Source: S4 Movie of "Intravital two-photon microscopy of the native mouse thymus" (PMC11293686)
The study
The authors develop a way to image the thymus in place in living, anaesthetised and ventilated mice. The chest is opened between two ribs and a ring-shaped holder is glued to the thymus to limit movement from the heart and lungs. They use it to study thymic blood vessels and blood flow with and without sublethal total body irradiation.

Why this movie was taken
It is the representative merged-colour video of the irradiated condition, from a 10-week-old UBC-GFP mouse; irradiated mice received 4.5 Gy about 24 h before imaging. Red is Evans blue, injected into the blood to label vessels; it can also label the thymus capsule non-specifically. Red blood cells are not labelled and, where resolved, appear as dark gaps in the red. Green is GFP, expressed in all cells; blue is autofluorescence. Single panel, 300 frames. The microscope recorded at 30, 60 or 120 frames per second; the rate and any averaging for this file are not stated. Scale bar about 50 µm.

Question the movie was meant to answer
What can be seen of the blood vessels, and of any movement of blood inside them, in the thymus of a living mouse about a day after irradiation?

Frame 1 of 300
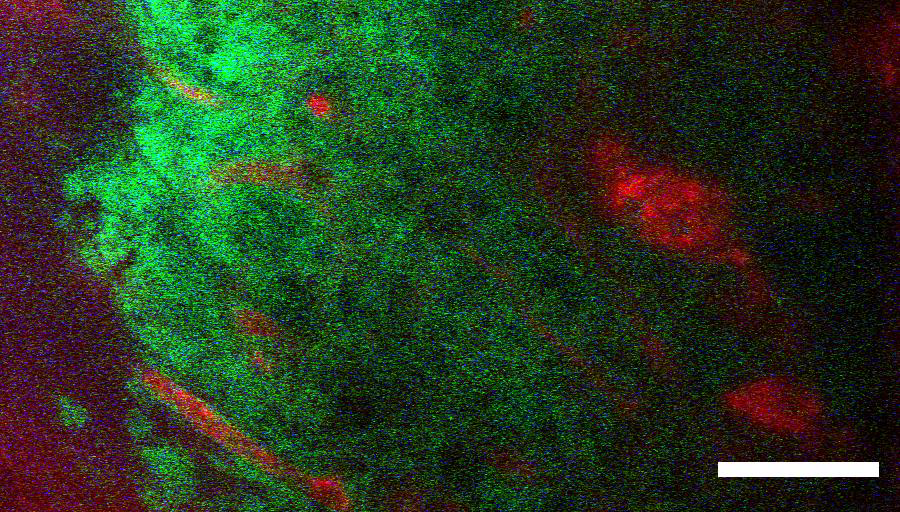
The thymus is where T cells mature: thymocytes pack a scaffold of epithelial cells, fed by fine cortical capillaries that generally connect with larger vessels around the corticomedullary junction. Those vessels supply oxygen, admit progenitors and let mature T cells leave. Sublethal irradiation is known to kill most cortical thymocytes by p53-driven apoptosis; in one mouse study the thymus had almost no CD4/CD8 double-positive cells by day 1, while capillary staining persisted (PMC2275947). The movie asks whether vessels in such a thymus stay perfused and how blood moves through them.

Here the vessels carry Evans blue, which binds plasma albumin, so plasma has reached them. A straight capillary about 7 µm wide runs inward from the lobe's edge, and short segments and a round profile nearby are probably vessels crossing the optical plane. Deeper in the field lie two wider dye-bearing profiles, the larger roughly 23 by 35 µm. They could be venules, but dye held by cells or connective tissue would look similar. The larger one is mottled, and a single frame cannot say whether unlabelled red cells cause that.

GFP-expressing cells form a dense band along the edge and fade inward; thymocyte loss could contribute, but so could imaging depth. The diffuse dye outside the edge probably marks capsule or surrounding fluid, so it is not evidence of leaky vessels.

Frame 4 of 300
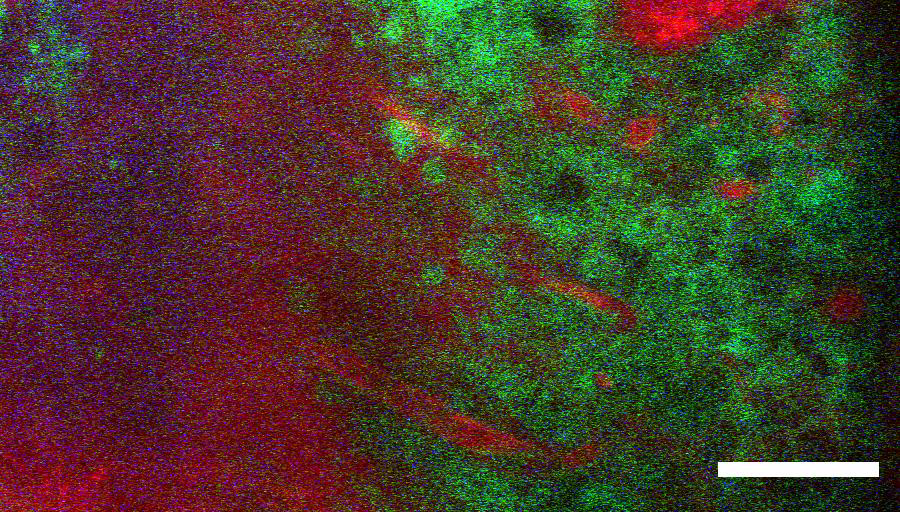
The whole lobe is being carried along the microscope's depth axis, most likely by ventilation or the heartbeat transmitted through the chest; the frame rate is not given, so I cannot say which. The plane cuts the lobe's sloping surface roughly 70 µm farther in, yet the tissue itself moves sideways by no more than about 5 µm. The vessel pattern is replaced because a more superficial layer has come into the plane. Most of the motion comes first; over the last step the same vessels stay within a few micrometres, as if the tissue were briefly slowing.

The layer now reached holds several plasma-filled capillaries, two of them running obliquely inward from the edge, and part of a much wider dye-bearing profile, so dye is present at more than one level. The plane is still changing too much between these frames to follow red-cell gaps, so flow cannot be judged yet.

GFP-expressing tissue extends more evenly inward here, which weakens thymocyte loss as the explanation for the earlier fading and favours depth. Diffuse dye broadens at the edge, probably because the capsule is cut obliquely.

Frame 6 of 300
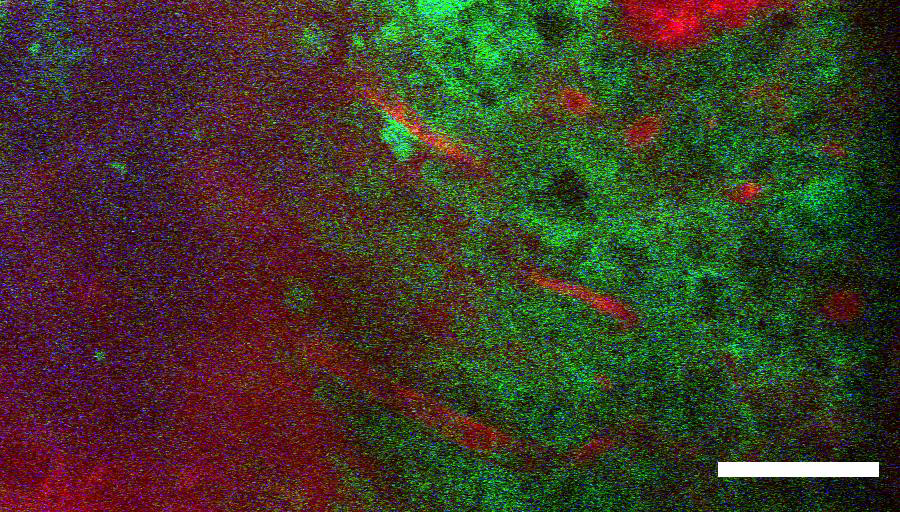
Blood is moving through the upper capillary. While the lobe comes almost to rest, the dark gaps left by unlabelled red cells and the plasma between them advance together along this vessel by about 4 µm from one frame to the next, away from the lobe's edge and into the tissue. The vessel wall and surrounding cells do not make this shift, so it is flow within the lumen. The speed in real time stays unknown without the frame rate.

The capillaries are about 5–6 µm wide, close to the size of a mouse red cell, so red cells should pass in a narrow column.

The lobe is in what looks like a quiet phase between mechanical pushes from the lungs or heart; most vessels shift sideways by only a few micrometres, but a small residual depth change continues. The upper capillary becomes a continuous dye-filled segment about 40 µm long, an elongated profile deeper in shrinks to a rounder one, and the diffuse dye overlying the cortex thins. These changes most likely reflect a new optical section, not vessels opening or constricting.

A bright GFP-expressing cell or small cluster stays beside the upper capillary, probably perivascular. A GFP-poor patch about 14 µm across also persists; it could be a weakly expressing cell or a cell-poor space, and is not by itself evidence of radiation damage.

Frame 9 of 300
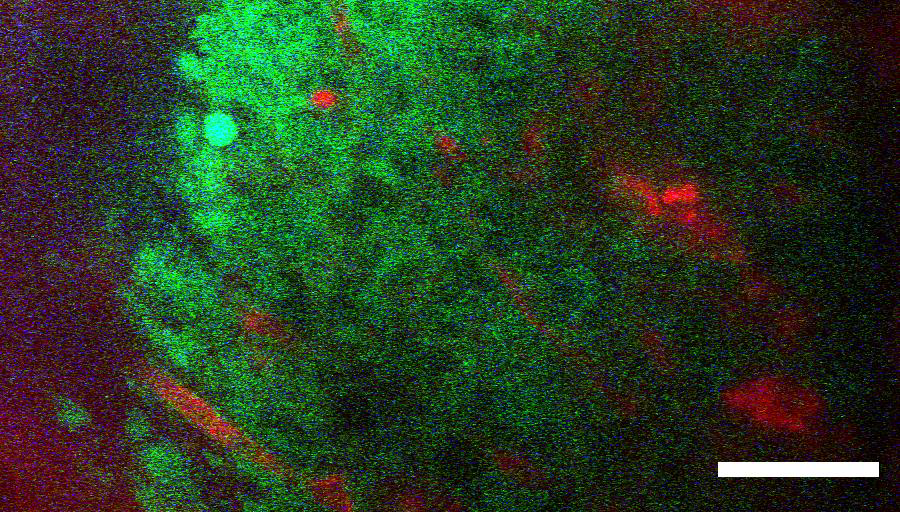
The lobe swings back along the depth axis, reversing its earlier push: a recoil fitting cyclic forcing by lung or heart. The plane now cuts the sloping edge roughly 40 µm farther out, while cells and vessels seen at successive levels stay within a few micrometres sideways. The edge capillary, nearby round profile and two wide profiles resemble the arrangement described at the start, so the tissue has probably returned near that deeper plane.

Dye-bearing plasma still fills the capillaries. The upper capillary, where blood was seen moving, leaves the plane, so its flow cannot be followed here. The larger wide profile goes from faint to bright and patchy as its section changes; this is probably not a surge of blood.

Rounded GFP-bright cells about 10 µm across appear at the surface, one also strong in the autofluorescence channel. They may be macrophages or other capsular cells, brought into focus rather than migrating. GFP again fades inward within a few frames, which favours optical position over thymocyte loss.

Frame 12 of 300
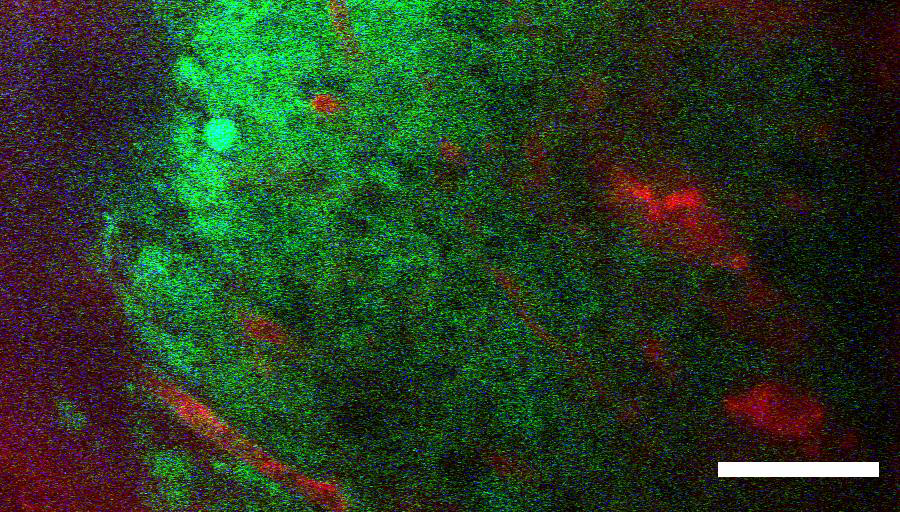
The lobe has settled into another quiet phase after its recoil, with most structures within 1–2 µm of where they were. A small depth wobble remains: the bright surface cell and the nearby round capillary profile dim together in the first step, and the cell then recovers. That shared change points to tissue motion rather than altered GFP or blood content.

The new optical section joins the edge capillary to the dye-filled patch at its deeper end, showing a probably single, plasma-filled path roughly 70 µm long. Bright and dark streaks inside it rearrange between frames while its outline stays, probably as red cells pass, although no single gap can be followed. The upper wide profile behaves differently: it keeps its bright, bent band in nearly the same place throughout. Such a stable pattern is more likely fixed structure or stationary contents than blood cells passing through.

A thin, curved GFP-bearing structure comes into view outside the cortex, possibly a flattened capsular cell. The rounded bright cell stays put, showing no sign of crawling.

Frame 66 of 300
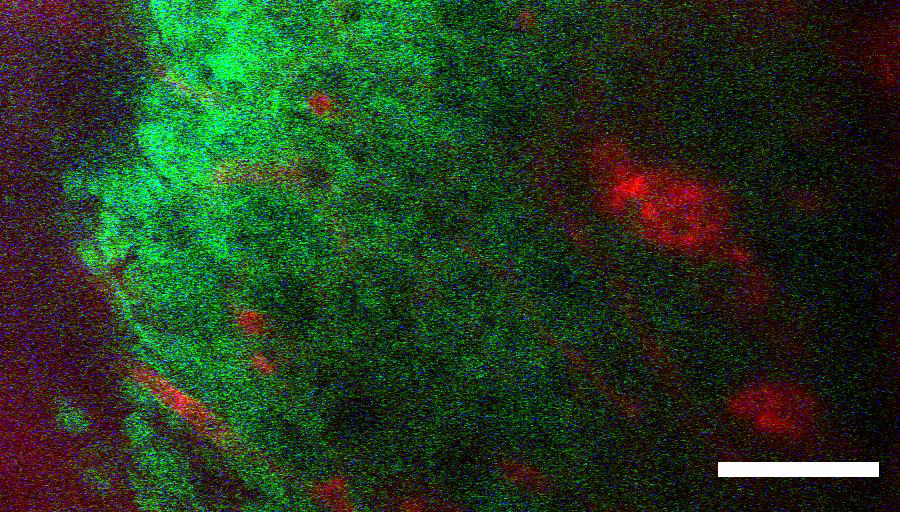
Blood keeps flowing inward along the upper capillary. Each time the lobe dwells with this vessel in the plane, the pattern of red-cell gaps advances by about 2.5–5.5 µm per frame, always away from the edge, and a different pattern is present on the next visit.

The lobe is still moved back and forth in depth by an outside pump, and its elastic recoil is very reproducible. About every 11 frames it is displaced, dwells, and springs back within a few frames to almost the same place; over a whole stroke its structures move sideways by 5 µm or less. A ventilator breath fits if the file runs near 30 frames per second; a heartbeat fits better if it runs faster.

After several such cycles, plasma still fills the edge capillary and a transverse capillary about 8 µm wide in the cortex, with no sign of new leakage. When the tissue passes through the earlier section, the upper wide profile shows the same bent bright band. Blood streaming past should have reshuffled it, so fixed structure or stationary contents are likelier there.

The bright surface cell has not migrated away: it reappears in place as the lobe recoils, then leaves focus. A second bright cell or cluster likewise recurs at the edge, so neither shows crawling.

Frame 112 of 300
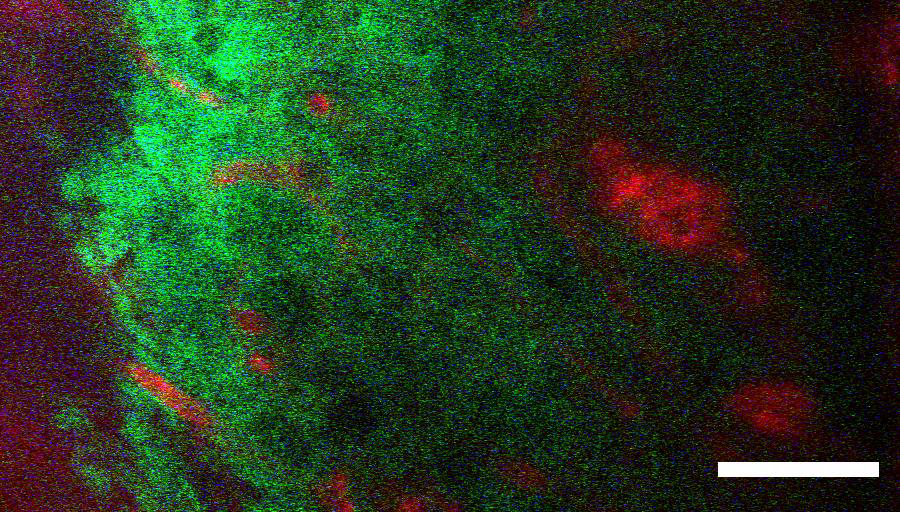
Flow in the upper capillary slows almost to a stop. Early in this stretch its red-cell gaps advance by about 4–6 µm per frame, but around frame 94 the step shrinks below 1 µm, and over frames 105–108 a bright plug of plasma sits just past the fork, shifting by no more than about 1 µm per frame with no consistent direction. The contents differ between these two sightings, so some blood moved in between. A passing white cell, a change at the branch or pressure from the stroke could each cause a brief pause; nothing here separates them.

The other vessels keep their plasma filling and layout through about four more depth strokes, and the lobe retraces nearly the same path in and out. The transverse cortical capillary now shows as an arch with a thin descending limb, and a narrow capillary at the edge is brighter and beaded. A slight depth difference probably explains the arch, while the beads' dim gaps could be red cells.

The larger deep profile keeps its outline, bright upper end and fine mottling when the same depth returns, so that mottling is fixed rather than streaming blood.

Two bright surface cells reappear about 28 µm apart on both strokes, arguing against rapid crawling. Round GFP-poor spaces about 10 µm across also recur deeper in; they may be fat cells or cell-poor gaps, and do not establish radiation damage.

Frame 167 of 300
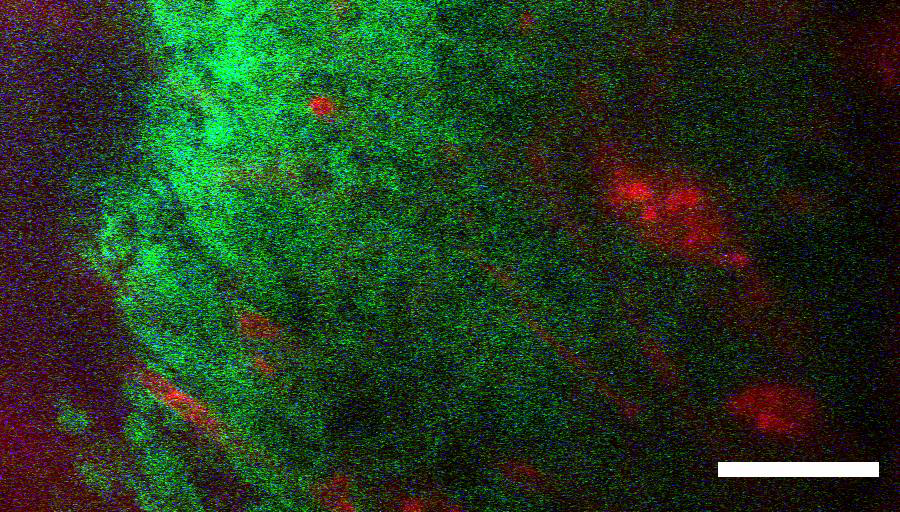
Flow in the upper capillary has resumed. By about frame 125 its red-cell gaps again advance inward, by roughly 3–6 µm per frame, so the earlier near-stop was brief and the vessel was not blocked.

The vessels keep their layout through about five more depth strokes. The round cortical capillary profile and the smaller deep profile return to within about 1 µm, so the organ still recoils elastically, with no clear new leakage. A capillary 3–4 µm wide, only partly visible before, can now be traced for about 65 µm through deeper tissue, while the transverse arch fades and the beaded edge capillary drops out. The section is probably slightly different; closure or regrowth need not be invoked.

The larger deep profile looks narrower and clumpier. Its bright band breaks into patches within one frame as the bright surface cell dims, and the same patches belong to this depth in earlier strokes, so changing depth explains it without moving red cells.

During each shallow dwell the lobe still wobbles: rounded cells outside the cortex sharpen and dim without changing their spacing. A second rhythm of about 8 frames runs beneath the main one of about 11. Heartbeats superimposed on a ventilator breath could explain this.

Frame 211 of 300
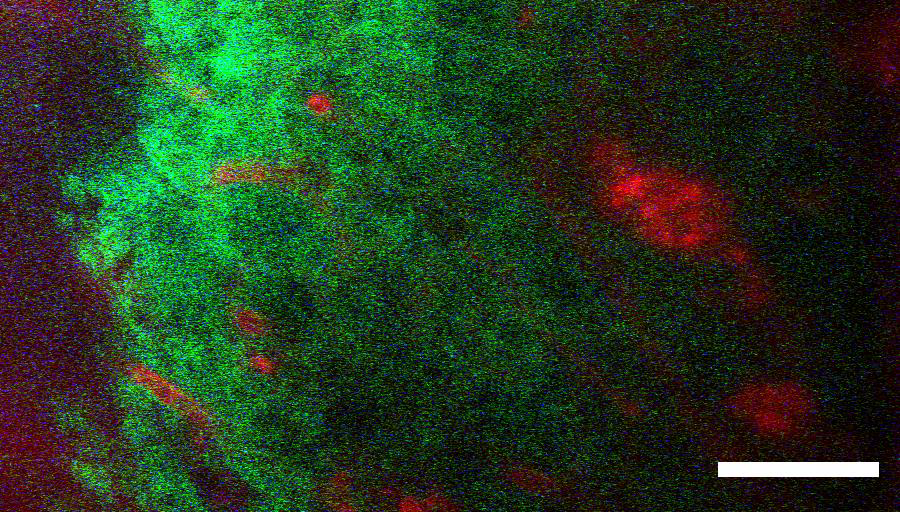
Blood still flows inward along the upper capillary, its red-cell gaps advancing by about 2.5–5 µm per frame in each dwell of this stretch, with no repeat of the near-stop seen earlier in the dwells that show it.

The irradiated lobe's vessels keep their arrangement through about four more depth strokes, with no clear new leakage. The transverse cortical capillary is visible again as an arch, while the thin, deeper capillary fades. Late in the recoil the two nearly swap within one frame, far too abruptly for regrowth or closure, so this supports the earlier reading that a small depth difference selects which vessels are seen.

The same step explains the larger deep profile: its narrow, clumpy form gives way to a broader, mottled oval as the arch appears. Its earlier narrowing therefore need not mean constriction. The mottling repeats that seen at this depth in earlier strokes, so it is a fixed texture: either blood there is not moving, or this is dye held in cells or connective tissue rather than an open lumen.

The two bright surface cells reappear about 29 µm apart as the lobe moves toward its shallow dwell, close to their earlier spacing. The organ carries them along, with no sign of independent crawling.

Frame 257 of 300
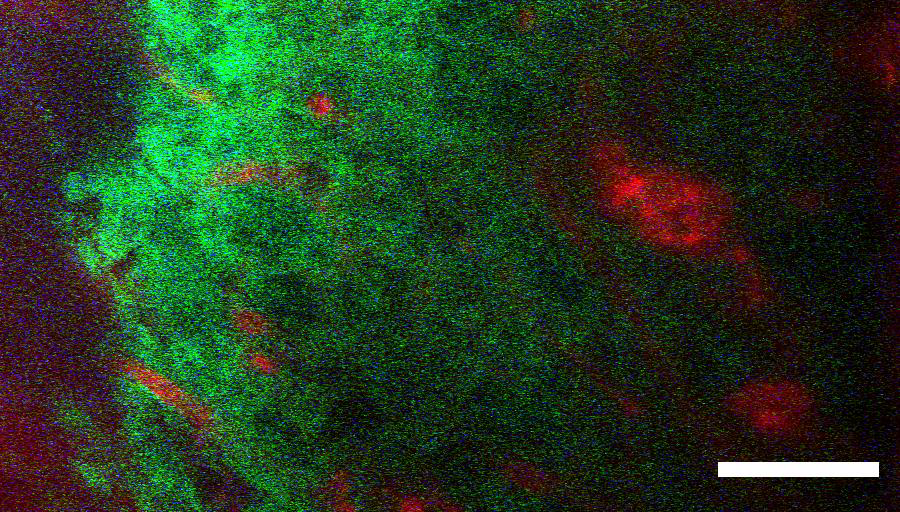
Flow continues in the upper capillary, with red-cell gaps advancing inward by about 3.5–6 µm per frame in this stretch, among the larger steps so far.

The irradiated lobe's other vessels still hold dye-bearing plasma after about four more depth strokes. The round cortical capillary, the transverse arch and both wide deep profiles return to within about 1 µm, with no clear new leakage or lasting deformation. Faint thin vessels beside the larger deep profile show slightly better, probably from a small depth difference.

The larger deep profile keeps its outline, bright upper end and finer mottling. Repeating that texture after so many strokes does not fit red cells streaming through it.

During the shallow dwell, a capillary about 35 µm long beside the round GFP-poor spaces first shows a dim central gap, then appears continuous a frame later. The gap follows depth: the middle of this vessel bows toward the surface, so slightly deeper sections catch only its two ends. It is therefore mainly an oblique section, not a column of red cells or a blockage.

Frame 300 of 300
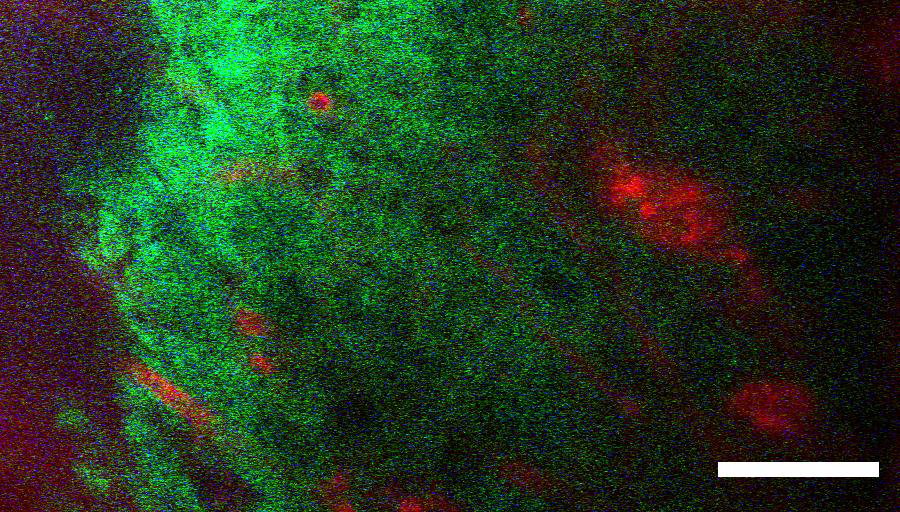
The irradiated thymus ends with blood still moving. In the last dwells the red-cell gaps in the upper capillary advance inward by about 3.5–5.5 µm per frame, and plasma-filled vessels lie in the same layout after about four more depth strokes. There is no clear new leakage or lasting deformation. The round cortical capillary and both wide deep profiles return to within about 1–2 µm.

The recoil now lands between two earlier sections. The transverse arch is faint while two thin, nearly parallel capillaries show deeper in, so these probably are separate vessels at neighbouring depths, all still filled.

During the last shallow dwell, the capillary beside the GFP-poor spaces is continuous in consecutive frames, as expected when the plane cuts its raised middle. The larger deep profile repeats the mottling seen at this depth many strokes earlier, so its contents are fixed. The two bright surface cells pass about 28 µm apart, still without crawling.

About a day after irradiation, at least this cortical capillary is perfused, with flow directed from the lobe's edge inward and interrupted only by a brief near-stop. Its speed in real units awaits the frame rate, and any radiation effect needs matched unirradiated vessels.

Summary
Blood flows through at least one cortical capillary of this irradiated thymus. In the forked upper capillary, gaps left by unlabelled red cells advance about 4 µm per frame from the lobe's edge inward (frames 5–6, 16–19, 125–129, 271–274). Flow nearly stops around frames 94–95 and 105–108 and has resumed by frame 125. Contents of several other capillaries also change between visits to the same depth. The two wide deep profiles differ: their mottling repeats from early to late strokes, so it is a fixed texture, not streaming blood. The lobe is carried up and down through the focal plane 27 times, every 11.1 frames. Its sloping edge seems to sweep about 70 µm, but its structures move sideways by 5 µm or less and return to the same places. A weaker rhythm of about 8 frames is superimposed. Depth differences select which vessels appear, so these changes need not mean opening or closure. Without averaging, 300 frames span about 2.5–10 s, so absence of leakage or crawling excludes only fast events. Thymocyte death cannot be judged, because GFP fading depends on depth.

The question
The movie answers much of it. About a day after irradiation, plasma fills fine capillaries (frames 1, 66, 211, 300), and red-cell movement is demonstrated in one of them, with direction. Its step of about 4 µm would mean roughly 0.13, 0.25 or 0.5 mm/s at 30, 60 or 120 frames per second without averaging; the true speed is unknown. In the other capillaries direction could not be measured. Whether the wide profiles are vessels with stationary blood or dye-holding tissue is unresolved. The untreated movie also shows gaps travelling about 4 µm per frame along one vessel. With one movie each, different vessels and unstated rates, this shows flow in both but does not test an irradiation effect.

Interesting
1. The upper capillary nearly stops and restarts (frames 94–125). Confidence is high for the slowing, because the same bright plasma plug stands past the fork over frames 105–108, and low for its cause. A white cell lodging near the fork, redistribution between branches or pressure from the stroke are possible; labelled leukocytes with timed imaging before and after irradiation would separate them.

2. The larger deep profile, about 23 by 35 µm, keeps its mottling across strokes while capillary contents change. Confidence is high that the texture is fixed and low on identity: stalled blood, or Evans blue held by cells or connective tissue. An endothelial marker and a second plasma dye injected later would decide.

3. Rounded, GFP-bright cells sit at the lobe surface, one about 10 µm across and also bright in autofluorescence (frame 9). They could be capsular macrophages; confidence is low, and signal spilling between channels is possible. Macrophage and mast-cell markers, single-channel controls and minutes-long imaging would test identity and movement.

4. Two rhythms, 27 and 37 cycles per 300 frames, move the lobe. Ventilator and heart are plausible sources; confidence is high for the rhythms and low for their assignment, since a fast heartbeat could be undersampled. Recording ECG and airway pressure would settle it and show whether the stroke modulates capillary flow.

